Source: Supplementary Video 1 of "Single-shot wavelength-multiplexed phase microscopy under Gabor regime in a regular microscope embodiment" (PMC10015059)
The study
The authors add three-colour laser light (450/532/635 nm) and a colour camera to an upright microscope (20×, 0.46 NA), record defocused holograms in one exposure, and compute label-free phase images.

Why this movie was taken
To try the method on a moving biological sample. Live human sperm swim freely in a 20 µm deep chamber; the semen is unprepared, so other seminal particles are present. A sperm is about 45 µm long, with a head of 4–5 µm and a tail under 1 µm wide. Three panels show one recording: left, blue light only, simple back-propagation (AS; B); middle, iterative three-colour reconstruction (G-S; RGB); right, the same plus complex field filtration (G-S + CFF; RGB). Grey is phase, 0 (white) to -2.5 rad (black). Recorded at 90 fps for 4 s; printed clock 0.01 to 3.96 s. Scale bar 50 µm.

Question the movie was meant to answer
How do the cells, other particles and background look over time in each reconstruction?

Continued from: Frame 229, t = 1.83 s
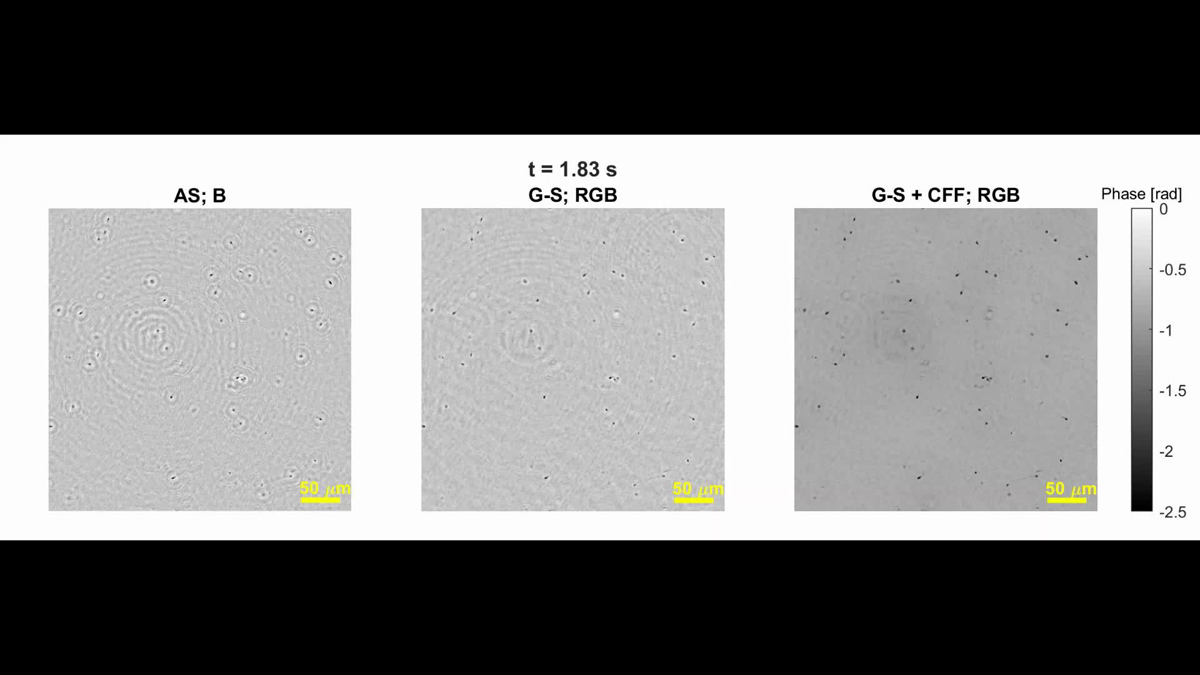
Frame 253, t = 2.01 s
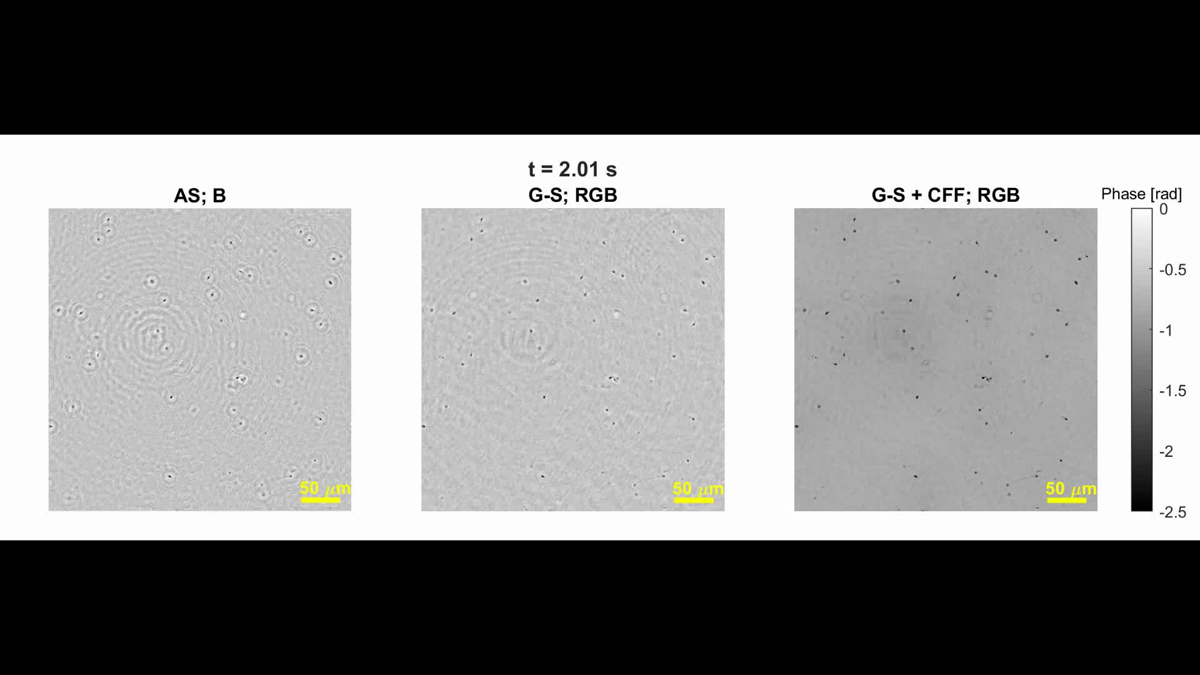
The two sperm beside the stationary pair travel side by side on their curved courses, so the turn was a real change of heading rather than one sideways swing of the head. The follower's head advances about 5 µm in 0.18 s, roughly 26 µm/s, with its oval outline still tilted along its path. The leader covers the same distance, leaving them about 22 µm apart. The follower's 50 µm/s therefore did not last; frame timing, head swing or tracking error could have inflated it. Turning together fits fluid coupling, but two cells each turning by their own beat would look the same.

At the upper left, the second sperm swims on by about 5 µm, opening the gap from the body it crossed to roughly 17 µm while that body stays still. It now lies about 50 µm from where it started, which makes a tether very unlikely, and it nears a second stationary body about 15 µm ahead.

The low swimmer advances another 4–5 µm; the pair and clump remain fixed.

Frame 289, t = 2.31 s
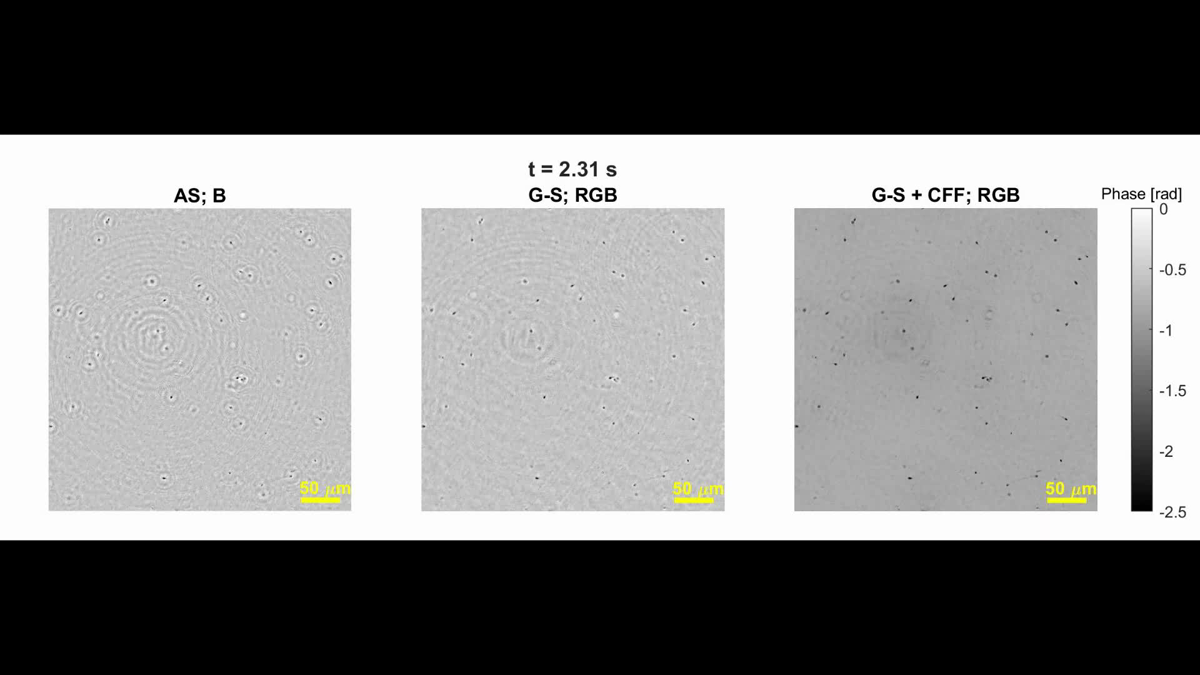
Both sperm beside the stationary pair keep swimming away from it, the rear one covering about twice the ground. Its head moves about 15 µm in 0.3 s (roughly 50 µm/s) against about 8 µm for the leader, so the two are nearly abreast, about 19–20 µm apart. A lasting difference in tail power or stroke efficiency would explain this. Unequal speeds do not exclude fluid coupling.

The faster cell's travel includes a jump of about 5 µm at 2.19 s. In that same frame its neighbour, the low swimmer and the restless body below the clump, well over 100 µm away, also jump. Independent flagella should not stroke in unison at such distances, so the jump probably reflects uneven frame timing and says nothing about this cell's beat.

At the upper left, the departing sperm swims on by about 11 µm, roughly 37 µm/s. It is now about 24 µm from the body it crossed and almost touching, in projection, a second stationary body.

The low swimmer advances about 8 µm; the pair and clump stay fixed.

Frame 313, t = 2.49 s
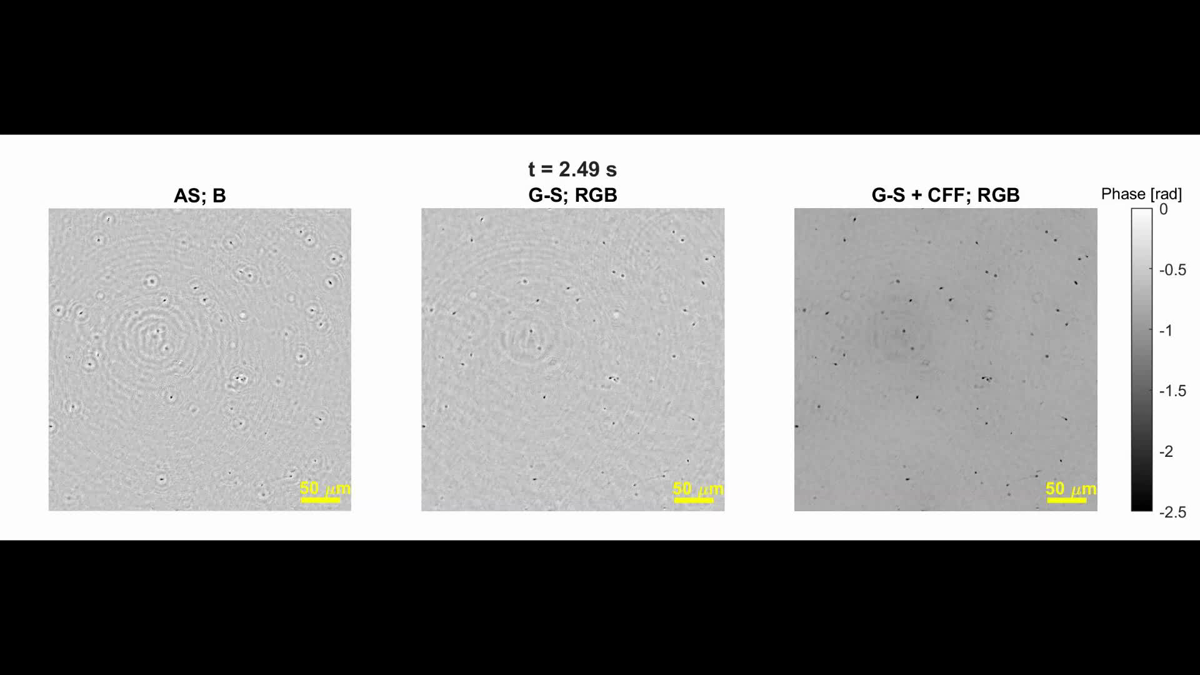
Both sperm near the stationary pair swim on, still curving gently to the same side. The faster head covers about 6 µm in 0.18 s, or 30–35 µm/s, while its neighbour advances roughly 4 µm. They remain nearly abreast, about 19 µm apart. The faster cell looks slower than before, but so do its neighbour, the low swimmer (about 3 µm) and the upper-left swimmer over the same stretch. A dip shared by separate cells fits uneven frame timing better than a change in one flagellum, and since the cell never stops, its tail is probably beating throughout.

At the upper left, the departing sperm's image now blends with the second stationary body. It may be crossing at another depth, as it apparently did at the first body, or have met this one; the merged image cannot tell.

The pair, clump and most other bodies stay fixed, so the chamber fluid is still not carrying the swimmers.

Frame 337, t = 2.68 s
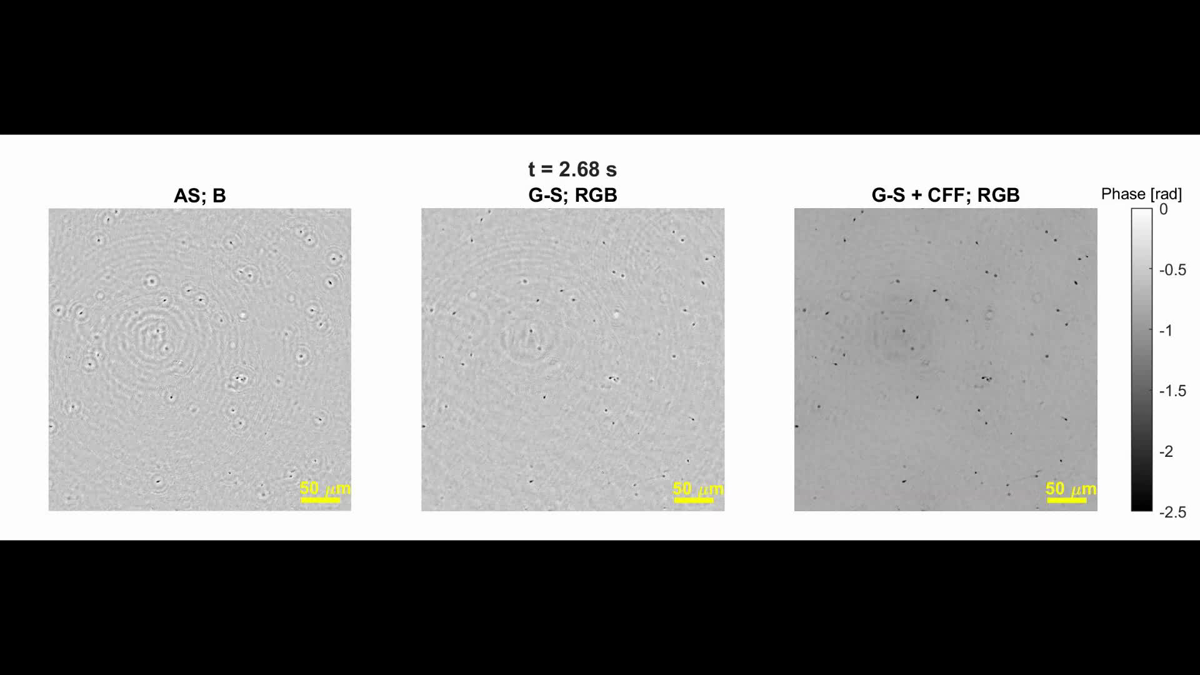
The sperm at the upper left has passed a second stationary body. Their images separate at about 2.56 s, and by 2.68 s the swimmer lies about 14 µm beyond, while the body it crossed has not moved. Having merged with and left two bodies, it is clearly a free swimmer, probably travelling at a different depth; it is now close to the edge of the field.

The two sperm near the stationary pair keep swimming away from it. The faster head advances 8–9 µm in 0.19 s, roughly 45 µm/s, against about 5 µm for its neighbour, and they stay about 19 µm apart. It now closes on a stationary dark body about 32 µm ahead.

Their travel looks stepped, with a jump of about 5 µm by 2.59 s in the faster cell. Its neighbour and the low swimmer jump in the same frame, and again together near 2.67 s. Shared steps in widely separated cells point to uneven frame timing, so their 0.1 s spacing gives no measure of the flagellar beat.

The low swimmer advances about 5 µm. The pair and clump remain fixed.

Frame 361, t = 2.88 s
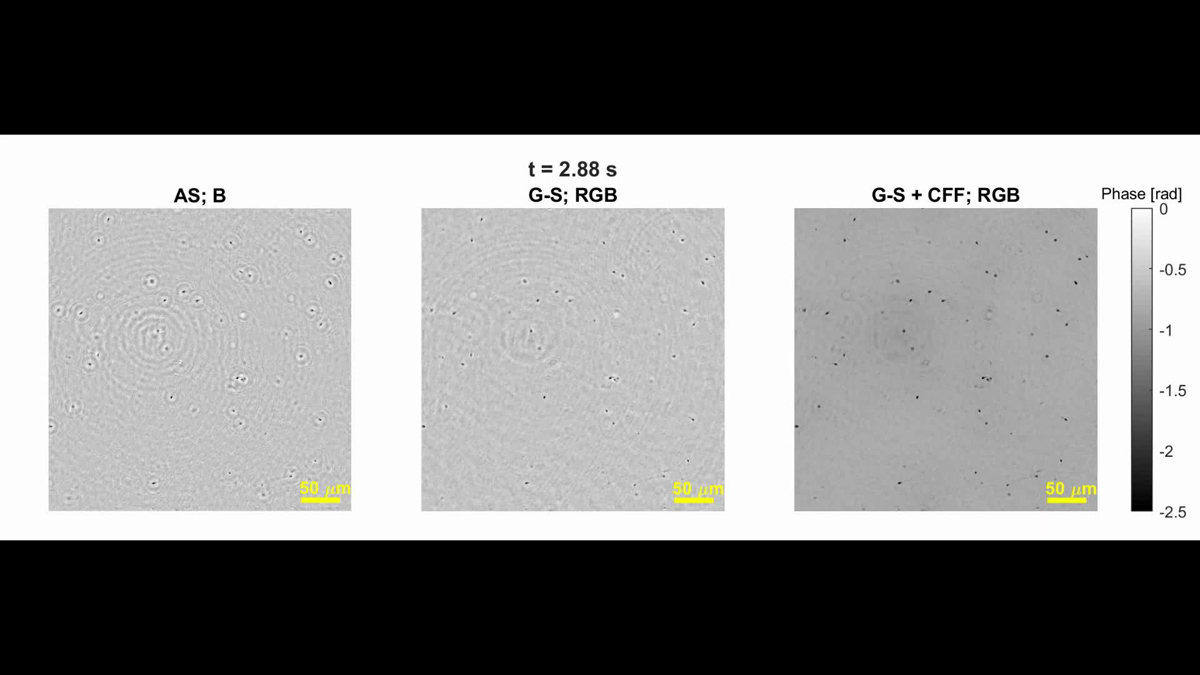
The sperm at the upper left swims out of view: its head reaches the edge of the field at about 2.8 s and is gone by 2.88 s, leaving both bodies it crossed in their original places. It had travelled roughly 80 µm from its starting point, which rules out a cell held by a 45 µm tail at a body along its path.

The two sperm beside the stationary pair are still propelling themselves, and the faster one is pulling ahead. Its head advances 6–7 µm in 0.2 s, roughly 31 µm/s, against about 4 µm for its neighbour, so their spacing widens from about 19 to 20 µm. Its tail is therefore still producing net thrust, and the gap to the stationary body ahead has shrunk to about 26 µm. The two cells and the low swimmer share their larger shifts near 2.74 and 2.88 s, so those shifts cannot be assigned to separate tail beats.

The low swimmer keeps its course for another 6 µm. The pair, clump and most other bodies stay fixed.

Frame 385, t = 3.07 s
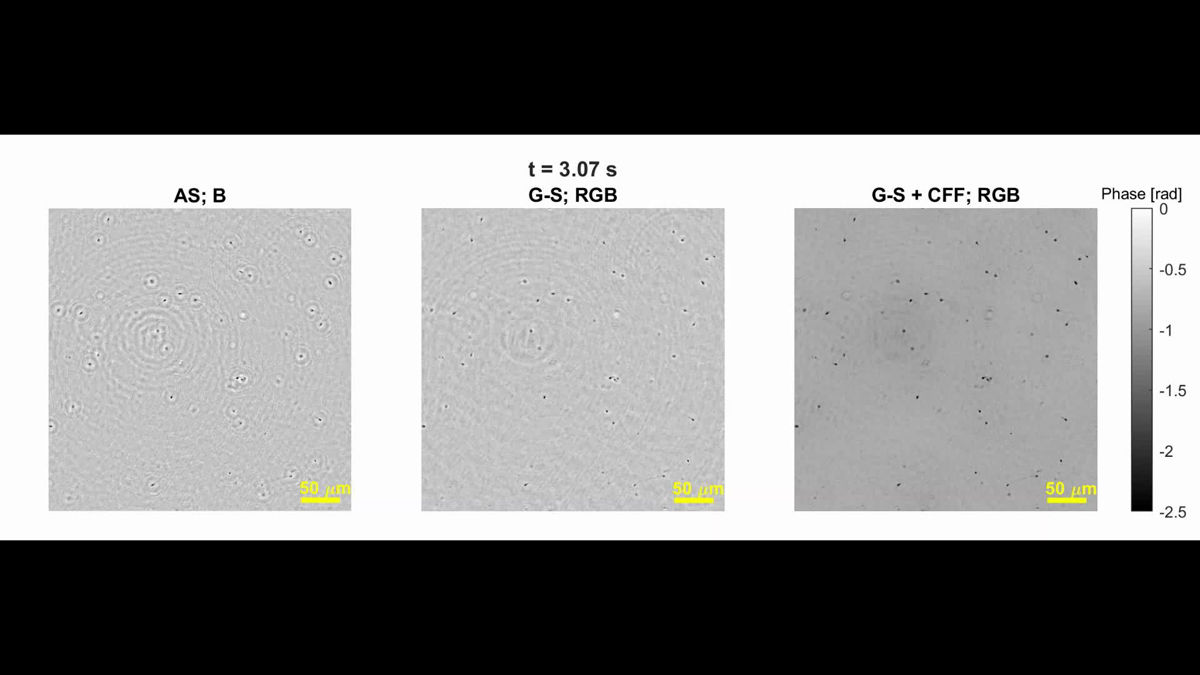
The two sperm near the stationary pair keep swimming, with less ground gained. The faster head covers about 5 µm in 0.19 s, roughly 27 µm/s, and comes within about 21 µm of the stationary body ahead. At this scale viscosity stops a cell almost at once when thrust ends, so its tail is probably still beating. Its neighbour gains 2–3 µm, and their spacing barely changes, at about 21 µm.

The low swimmer, well over 200 µm away, also shifts only 2–3 µm, about half its usual step. Because distant cells dip together, uneven frame timing is a likelier cause than each tail weakening at once, although chance or a shared condition cannot be excluded. The movie therefore gives no firm sign of a pause in any one flagellum.

Below the clump, the restless body now hardly moves. It lies about 18 µm from its fixed neighbour after a wandering course, and may be a weakly beating or loosely attached sperm.

The pair and clump stay fixed.

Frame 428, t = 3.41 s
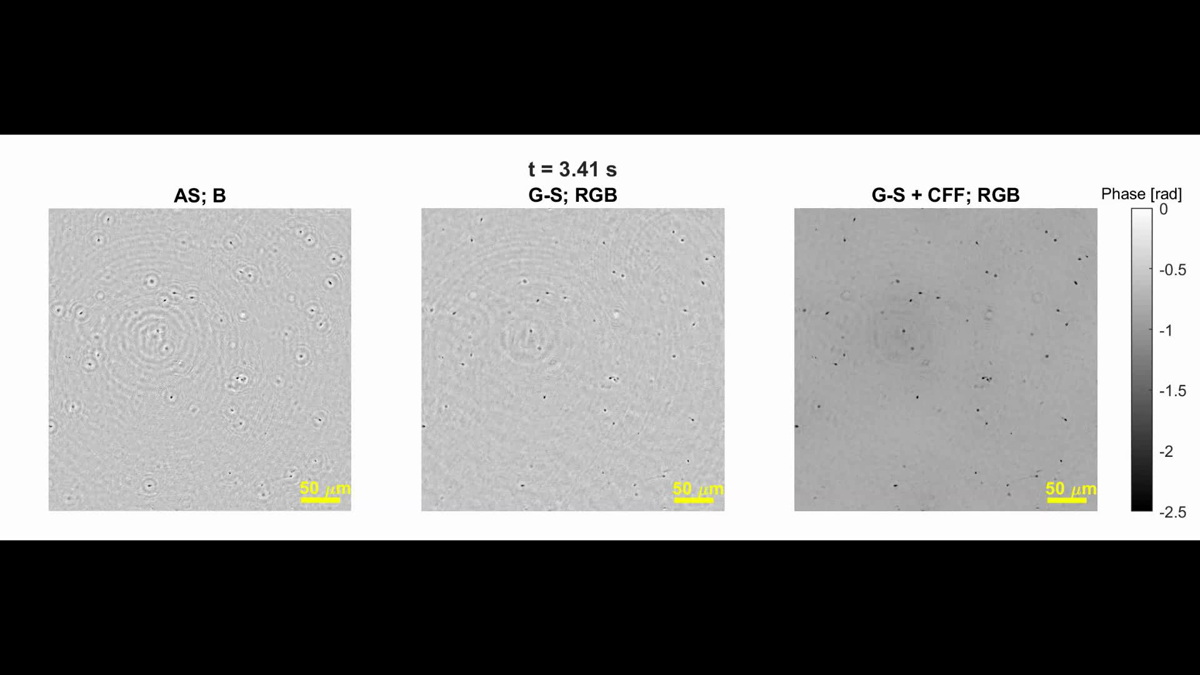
Both sperm near the stationary pair still swim. The faster head covers about 7 µm in 0.34 s, roughly 21 µm/s, and is now about 15 µm from the stationary body ahead, on a line that would carry it 8–9 µm to one side. Because its advance continues, its tail is probably still beating, and the wide clearance means its slowing need not be due to contact.

Its neighbour moves about 5 µm (15 µm/s), now heading almost opposite to its course at the start of the recording. It has turned steadily to one side throughout, so it is tracing an arc, as a sperm does when its beat is asymmetric and nearly planar (PMC8249298). Their spacing widens slightly, to about 23 µm.

The low swimmer gains only about 4 µm, about 12 µm/s. All three cells therefore look slow together. Uneven frame timing could do this, as could chance; fewer beats, smaller bends or wall drag would have to affect distant cells at once. The clump stays fixed.

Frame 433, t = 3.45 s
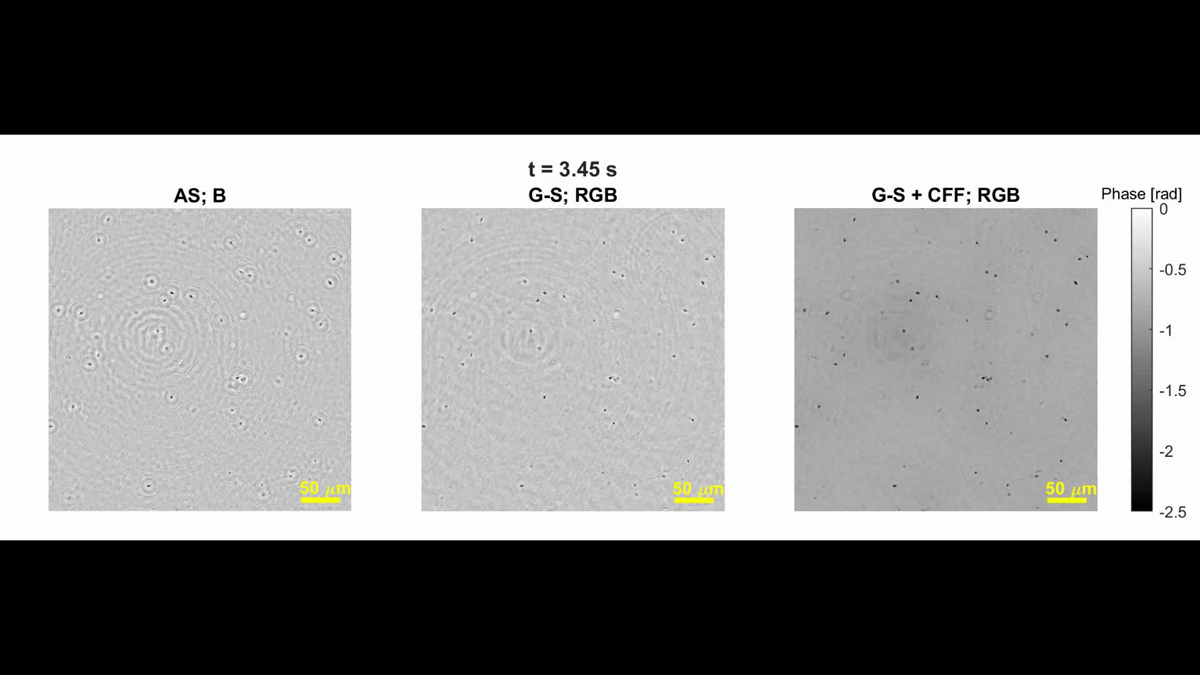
Both tracked sperm still propel themselves, but this interval lasts only 0.04 s, about half a tail beat at the rates known from other work, so it shows part of a stroke rather than net swimming. The faster cell's head shifts about 3 µm along its course by 3.43 s, then barely moves. It is now about 13 µm from the stationary body ahead. Its neighbour shifts about 3 µm in the same frame, then slips back by a fraction of a micrometre, which is near tracking error.

At their recent 15–20 µm/s, steady advance would give less than 1 µm. Head swing from the bending tail could supply the excess, but the shared timing makes uneven frame updating likelier, as with earlier steps that distant swimmers also shared. Coupled or coincident strokes remain possible for this pair alone.

The low swimmer moves about 1 µm, little more than steady advance predicts. The clump and other still bodies keep their places, so shared flow did not cause the jump.

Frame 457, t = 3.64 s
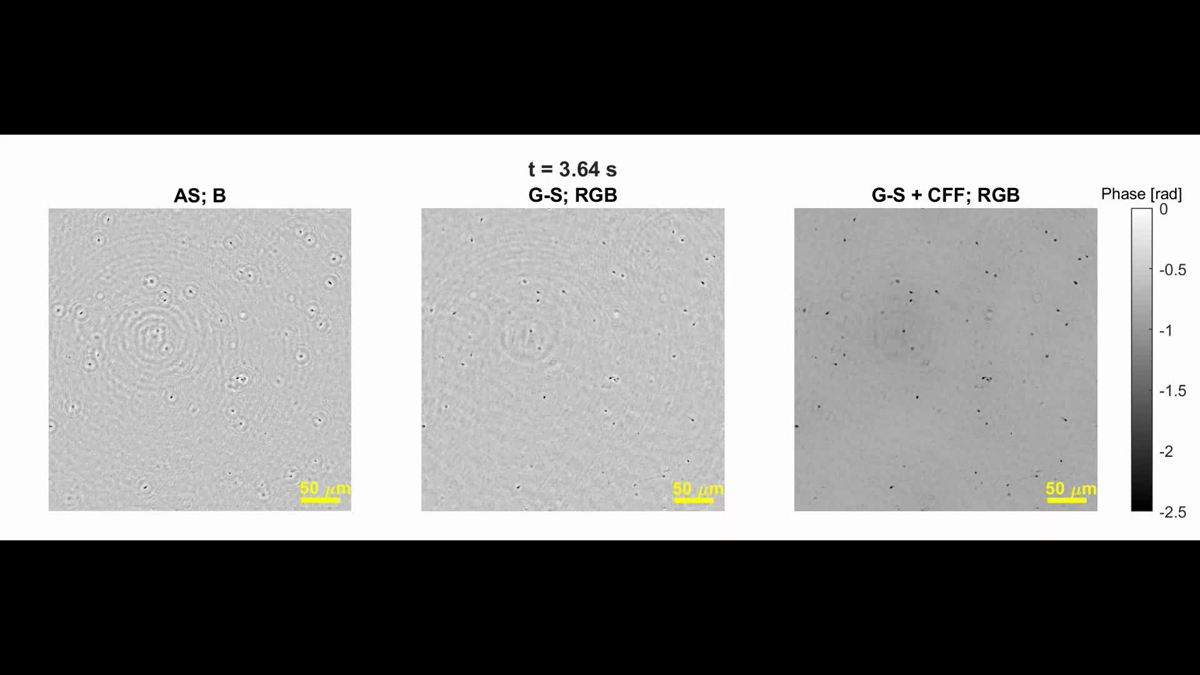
The faster of the two tracked sperm draws level with the stationary body that lay ahead, without stopping. Its head covers about 8 µm in 0.19 s, roughly 44 µm/s, and now lies about 10 µm to one side of that body, close to the miss distance projected at 3.41 s. The stationary body does not shift as the head passes, so it may be held to the glass. The low swimmer and the neighbour also look faster than in the slow stretch to 3.41 s, so the rise probably owes as much to frame timing as to a recovery of thrust.

The neighbour advances about 6 µm, now largely across the faster cell's path, as its steady turn to one side continues more tightly. The faster cell curves only gently, so their headings split and their spacing widens from about 24 to 32 µm. The difference in curvature suggests that each cell's own beat sets its course.

The low swimmer gains 4–5 µm; the clump stays fixed.

